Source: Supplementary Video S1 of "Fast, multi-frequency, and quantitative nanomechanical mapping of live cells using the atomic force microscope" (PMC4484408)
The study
The authors develop a faster way to scan whole live cells with an atomic force microscope (AFM), using the cantilever's mean deflection as the feedback signal, and apply it to cells in which the kinase Syk is acutely inhibited.

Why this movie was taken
It follows a live human breast cancer cell (MDA-MB-231) expressing Syk-AQL-EGFP, an engineered Syk that the drug 1-NM-PP1 (5 µM) blocks selectively. Images were taken every 90 s following drug addition, in culture medium at 37 °C on a gelatin-coated dish. This is not fluorescence: the single panel maps the cantilever mean deflection (A0), recorded as the tip scans line by line. A0 is related to local mechanical properties, and also changes with large changes in topography. Colours are false colour; no colour scale, clock or scale bar is printed, and the scan size of this series is not stated. Companion movies show the other signals and derived maps.

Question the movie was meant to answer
Does the cell's periphery and cytoskeletal architecture change after Syk is inhibited, and if so how, where and how quickly?

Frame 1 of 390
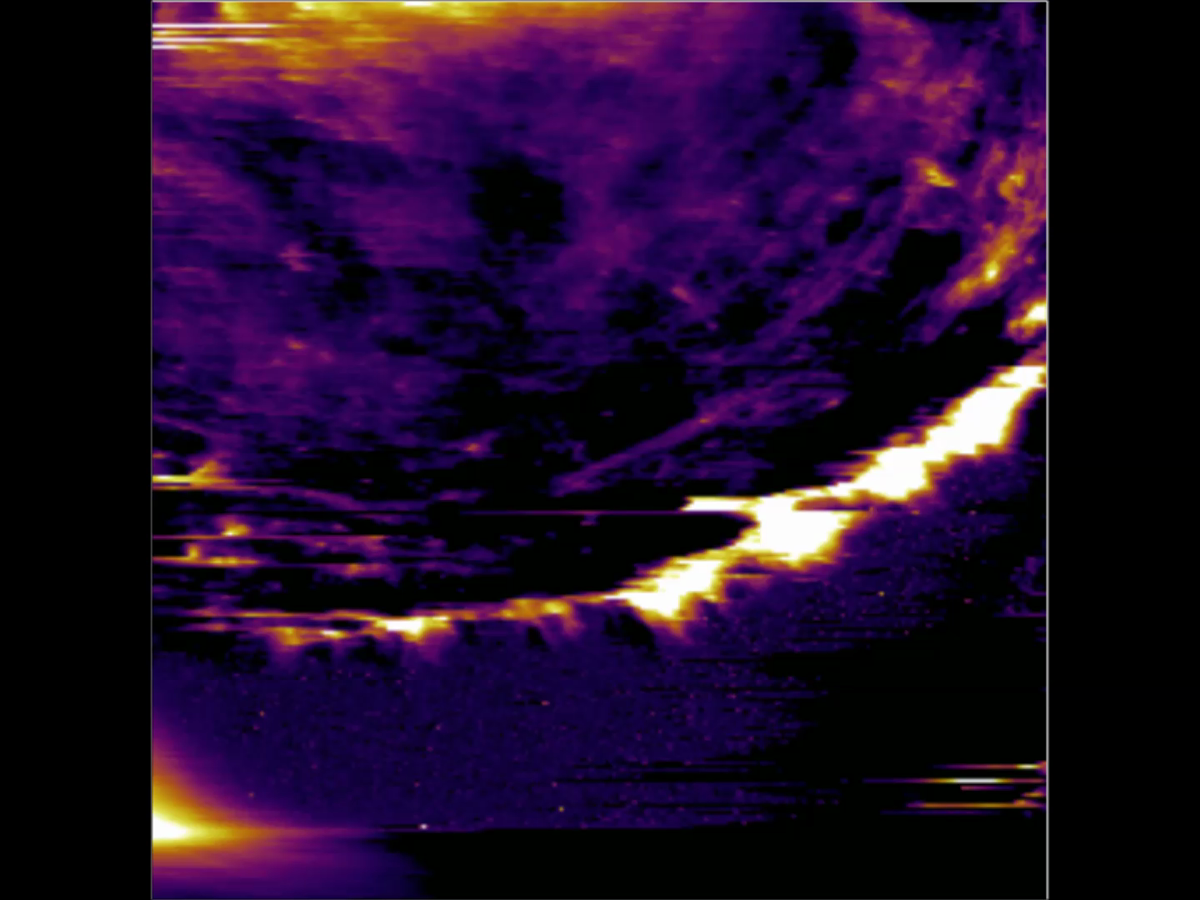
The subject is the margin of a spread, living breast cancer cell on gelatin. In such a cell, actin polymerisation pushes the thin edge outward, myosin II pulls on actin bundles and the cortex, and integrin adhesions carry that tension to the matrix; the balance sets whether the edge advances, holds or retracts. MDA-MB-231 cells have little or no Syk of their own (PMC6966528), so the engineered kinase supplies the activity. In other breast cancer work, Syk signals to cortactin and ezrin, which link membrane to actin (PMC5376343), and its expression slows cell migration (PMC6966528). Blocking its catalysis with 1-NM-PP1 tests whether the edge and its actin depend on continuing Syk signalling.

This scan carries no inhibitor label, so it may be a baseline and not an early drug response. The cell is well spread, with a continuous, gently curved margin facing bare substrate. A high-deflection rim lines that margin, broad along one stretch and thin with short outward spurs along another, probably small adhesions or retraction fibres. The rim could be a stiff, actin-rich edge, but the step down to the dish may also contribute. Behind it lies a low-deflection zone crossed by oblique, fibrous strands, probably actin bundles under the membrane, leading into the mottled cell interior. One frame cannot show whether the edge is moving.

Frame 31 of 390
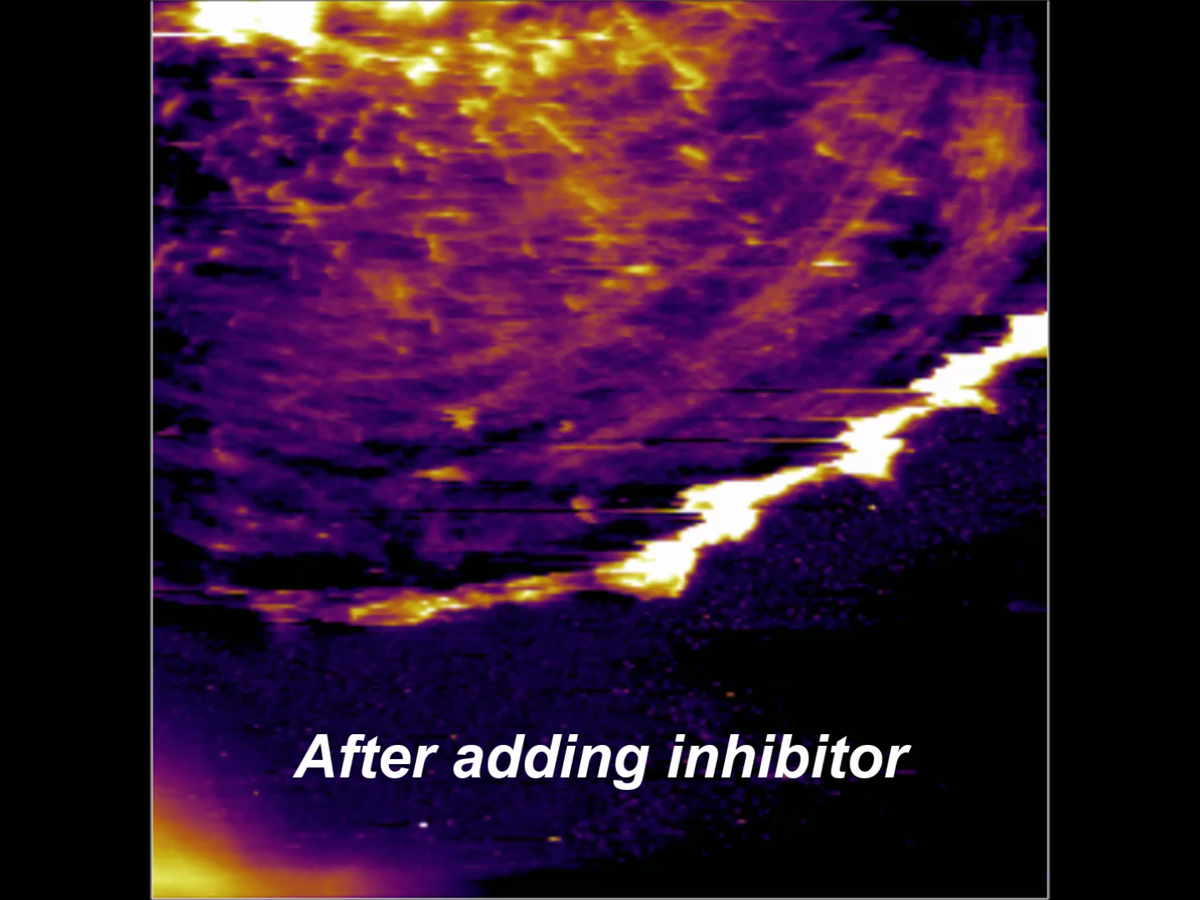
The cell has pulled part of its edge inward, which would fit a shift toward contraction over protrusion. Along the stretch with the broad rim, the margin has withdrawn by roughly 3–10% of the scan width and narrowed into a scalloped line, exposing substrate it had covered; particles on the dish stay in register, so this is not drift. The thinner stretch has moved less but lost most of its outward spurs, probably small adhesions or retraction fibres that released or were drawn in.

Behind the edge, the low-deflection zone has shrunk, and long oblique strands, probably actin bundles, now run through it. If Syk inhibition reduces adhesion turnover or protrusive signalling, myosin tension could pull the edge back and tighten these bundles. The stronger deflection over the cell body is weak evidence for tension, because the companion storage-modulus map does not rise with it; a change in scan conditions or relief could explain it. Ordinary edge fluctuation could also move the margin.

The inhibitor caption appears with this scan, so the first image was probably a pre-drug baseline, and the true interval between the two is not stated.

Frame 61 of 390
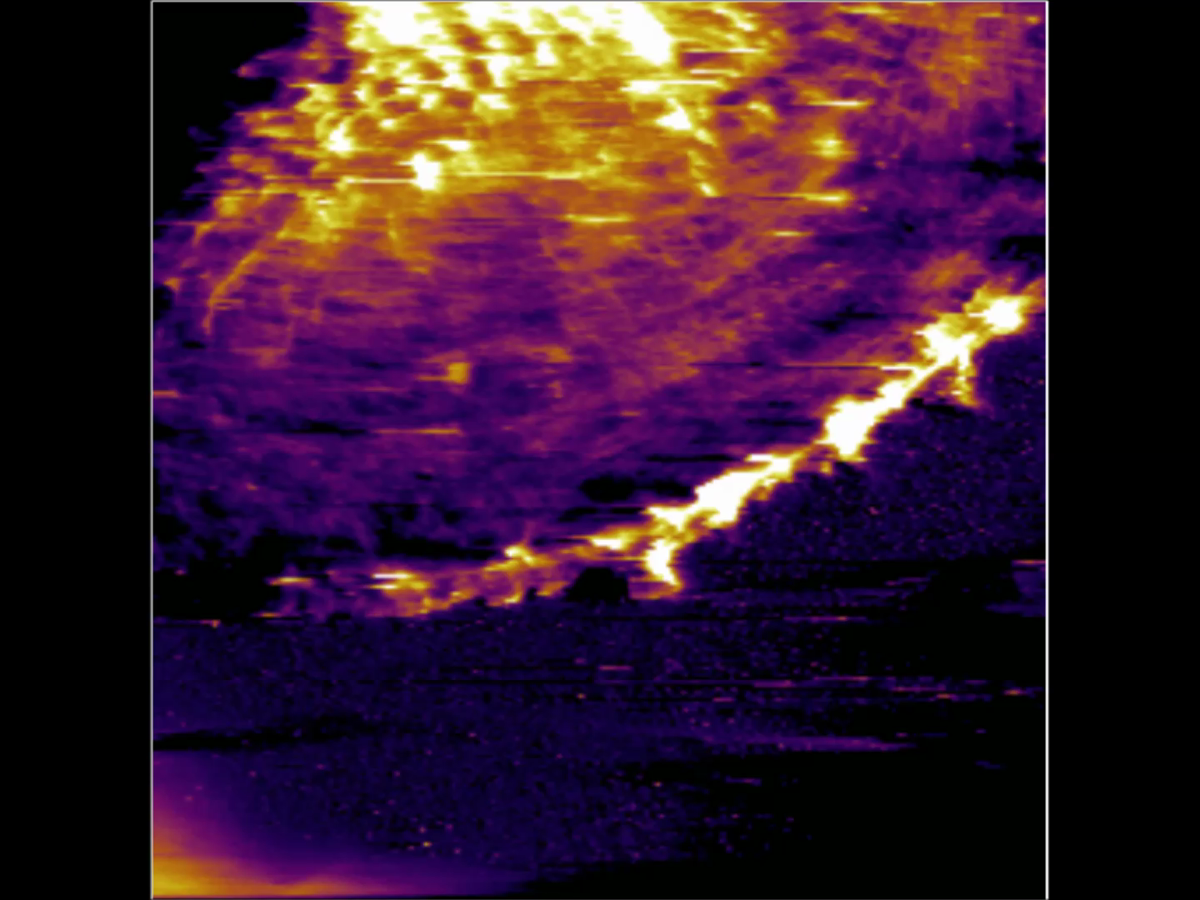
The cell keeps giving up ground, but by a smaller step than before: the edge retracts between points that seem to stay anchored. Along the scalloped margin, the thick lobes have narrowed and moved inward, leaving two short spurs behind, probably retraction fibres held to the gelatin by surviving integrin adhesions. The thinner stretch keeps roughly its position but frays into a ragged, toothed rim, as if local actin and adhesions were being dismantled piecemeal.

Deeper in, deflection rises over a broad area of the cell body, while the opposite flank drops to very low deflection behind a ragged boundary. That flank has probably not withdrawn: its oscillation amplitude and storage modulus in the companion maps remain unlike firmly contacted dish, so soft cell, steep relief or poor tip contact is more likely. Cytoplasm gathering and thickening, or a tenser cortex, could explain the central rise. The long oblique strands have blurred into a finer mesh, which weakens my suggestion of steadily tightening bundles and points to actin remodelling instead. Without an untreated comparison, Syk loss remains only a probable cause.

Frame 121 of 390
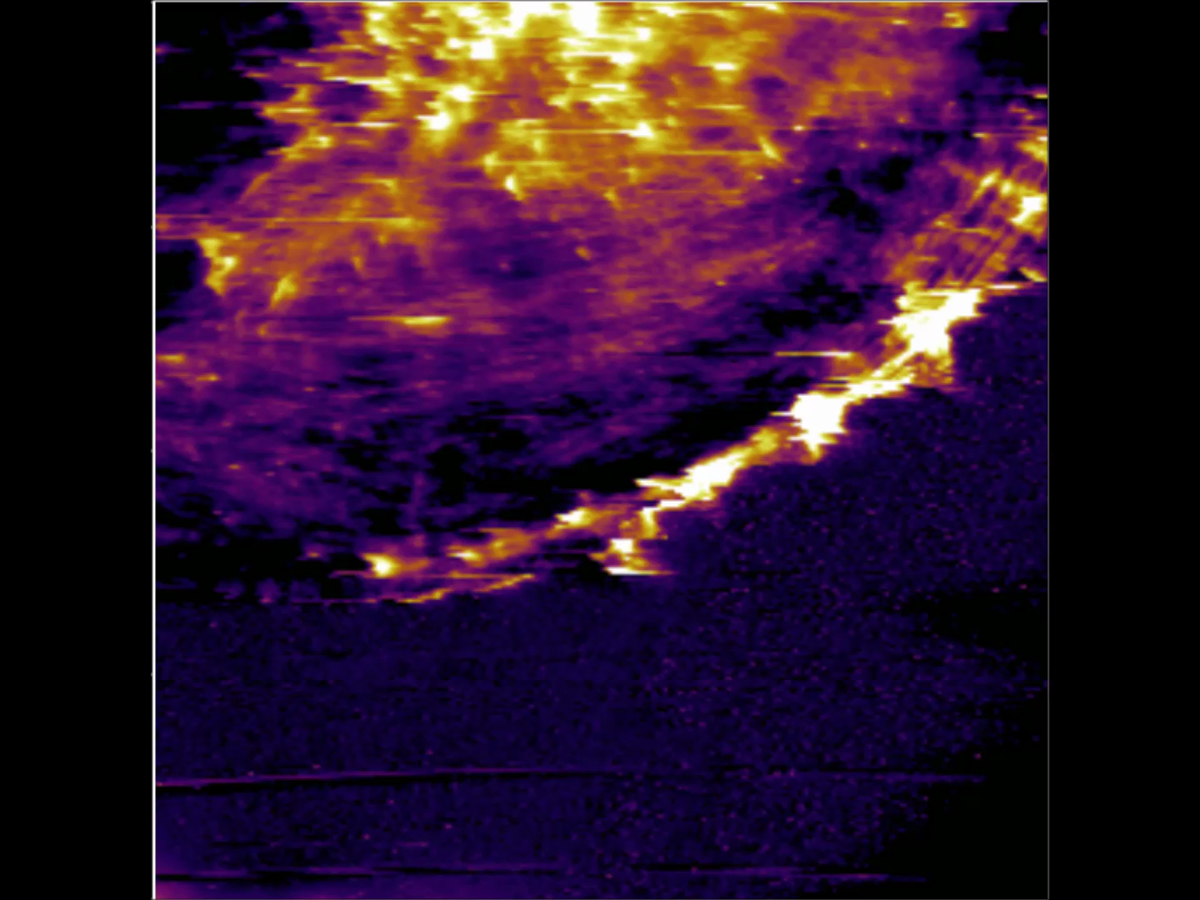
The cell is now separating into a raised marginal cable and a thin zone behind it, while the edge keeps creeping inward. Over two new scans, about three minutes, scattered low-deflection pockets behind the rim merge into a nearly continuous band. The peripheral actin mesh there has probably thinned: the companion modulus map reads this band as stiffer than the interior, with the pockets slightly stiffer than their surroundings, as expected where a thin lamella lets the tip feel the hard dish. That argues against simple softening. The cable itself reads no stiffer than the band, so its high deflection probably owes much to its height. Along the thinner stretch, the main rim pulls inward and leaves a fine line outside it, probably retraction fibres or a strip of membrane still attached to the gelatin.

Where the broad rim continues away from its spurs, parallel fibres sharpen from a faint patch, consistent with actin bundling under myosin tension between surviving adhesions. The lobes and spurs shift together, and because the dish particles stay in register, this is real movement of the cell and not scan drift. The cell body's strongest deflection has shrunk and broken up, so the central rise I noted was not a steady gathering or stiffening. Syk's role remains an inference.

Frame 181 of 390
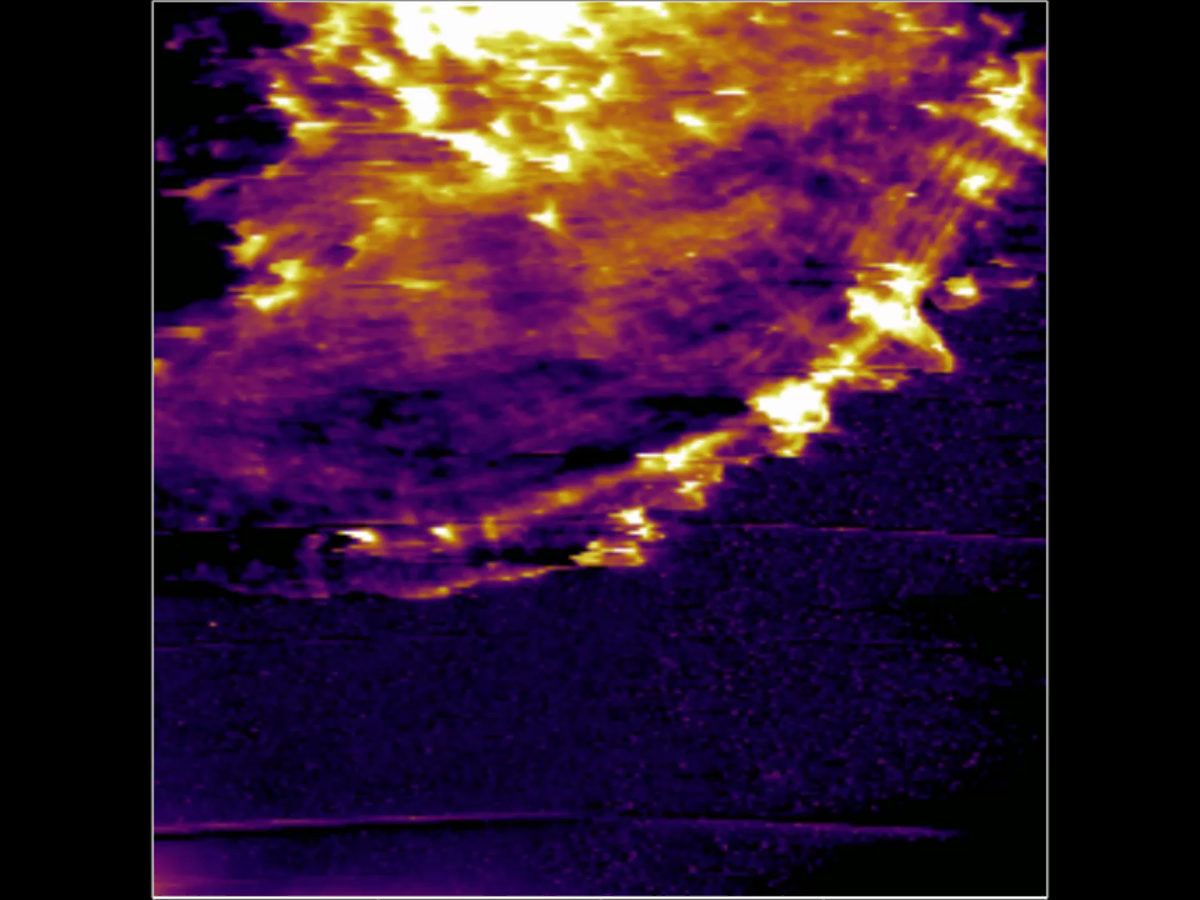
The cell retracts by pulling its marginal cable away from anchored points, and more in the second of two new scans than in the first. Along the scalloped margin, the thick lobes move inward while the tip of a triangular spur barely shifts, stretching the spur into a tether; scan drift cannot explain this difference. A small patch just beyond the edge now stands apart, probably a retraction remnant still held by integrins. Along the thinner stretch, the outer line holds its place and the gap to the inner cable becomes clearer, as if myosin tension is drawing the cable in faster than adhesions release.

Behind the broad rim, the low-deflection band largely fills in and faint crossing strands appear, though pockets persist close behind the cable. The companion modulus map changes little there, still reading as a thin layer over the dish, so the filling is weak evidence for repair; actin may be regathering, or the surface thickening slightly as cytoplasm moves with the edge. The parallel fibres persist, shifting inward with the rim. The cell body's strongest deflection also returns. Slowed adhesion turnover under Syk inhibition would fit, but remains unproven.

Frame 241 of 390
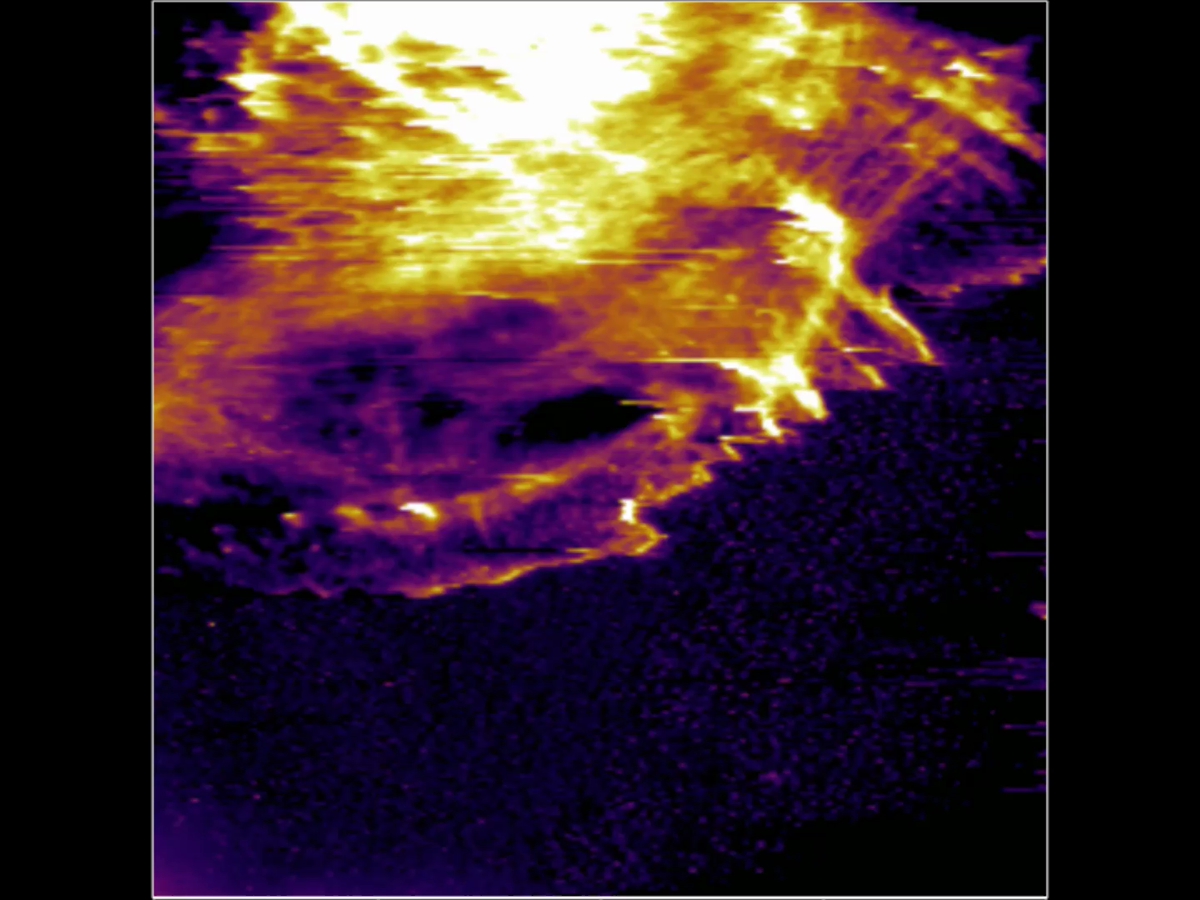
The cell now retracts abruptly along the scalloped margin, after one scan of only slight creep. The cable's junction jumps inward while the spur tips barely move, drawing the triangular spur into a long tether with a second beside it. The thick lobe next to them splays into short spurs. This fits myosin tension winning locally while integrin adhesions still hold the tips to the gelatin.

Beyond the junction, a thin, low-deflection sheet with a fine outer border now lies outside the parallel fibres. The border stays near its earlier position, so the membrane was probably left attached as the actin-rich region withdrew, and the "remnant" I described was probably part of it.

Deflection rises strongly across the cell body but not over the dish, arguging against a simple offset. The companion storage modulus barely rises over the same region, so a tenser cortex is poorly supported; cytoplasm piling up and steeper relief are more likely. The opposite flank partly regains signal. The thinner stretch keeps its outer line, so contraction is uneven; Syk inhibition remains only a plausible trigger.

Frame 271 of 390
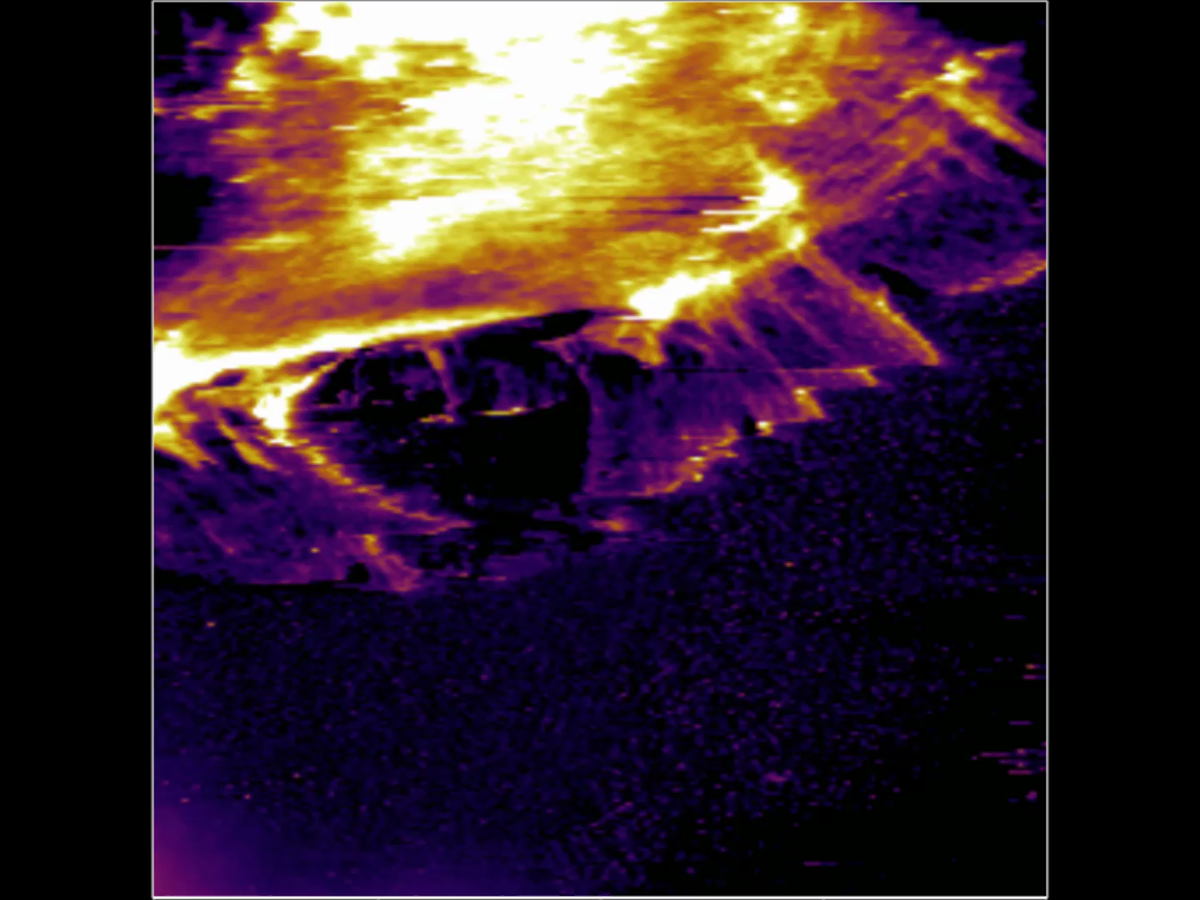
Within one new scan, about 90 s, the cell's margin gives way: the actin-rich body pulls back to a new, smooth, high-deflection edge, leaving its old periphery behind on the gelatin. The inner cable along the thinner stretch is no longer continuous. A large gap now opens around the former low-deflection pocket, bounded on one flank by a curved band that could be recoiled cable. This suggests stored myosin tension released when weakened actin or adhesions failed, although the scanning tip could have helped tear a thin sheet.

The old spur tips barely move, while straight fibres now fan from them to the withdrawn edge across a low-deflection sheet. Integrin adhesions therefore probably still hold membrane and retraction fibres where the thick lobes stood. The gap reads below the dish in deflection, but its middle already has the dish's signal in the companion amplitude and modulus maps, so it is at least partly bare substrate; around it, shreds of membrane or a tip losing contact beside the steep edge probably account for the rest. My suggestion that actin was regathering behind the rim now looks wrong, at least as lasting reinforcement. Syk inhibition remains a plausible trigger.

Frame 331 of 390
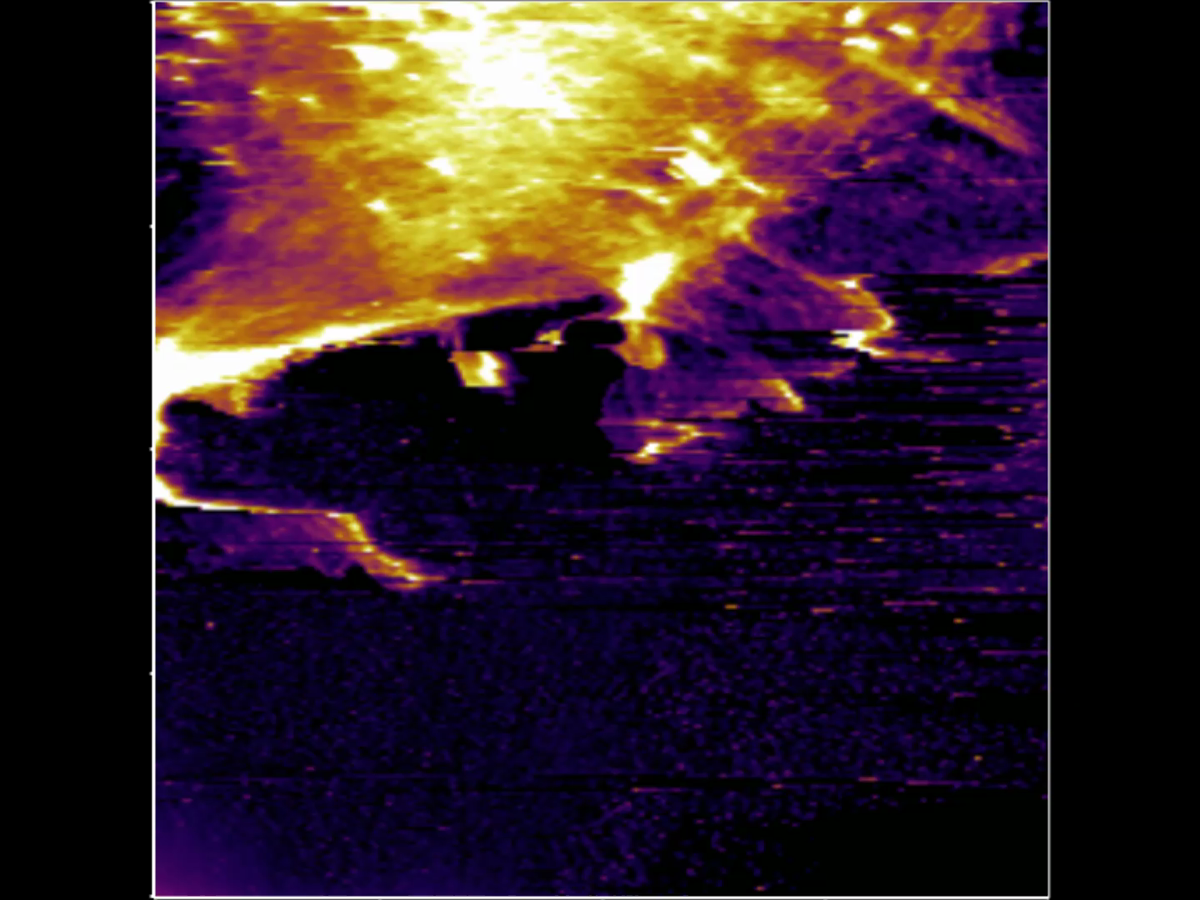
The cell body's new edge largely holds along the gap, but the apex where the fan meets the parallel fibres keeps creeping inward, by about 6% of the scan width, while the periphery left behind loses tension and breaks up. By the first of the two scans shown, the curved band and its neighbouring fibres have collapsed toward the body, widening the gap. The companion modulus maps contain one more scan before that image, in which the gap is at an intermediate stage; the collapse was therefore probably stepwise, and the whole interval about 4.5 minutes. Much of the gap now has the same fine texture as the dish, so it is bare substrate. Strands inside it become a loose flap that changes shape between scans, probably membrane dragged by the tip.

On the other side, the fan-shaped sheet shrinks, and in the second scan shown its long straight tether bends and its tip pulls inward. That suggests an integrin anchor or actin bundle has failed, so the attachments I described as holding are now partly giving way.

The cell body's strongest deflection shrinks and breaks up without a matching fall in the companion modulus, so a changed surface shape or material on the tip is more likely than relaxed cortical tension. Syk inhibition may have weakened this periphery, but tip damage could also be speeding its loss.

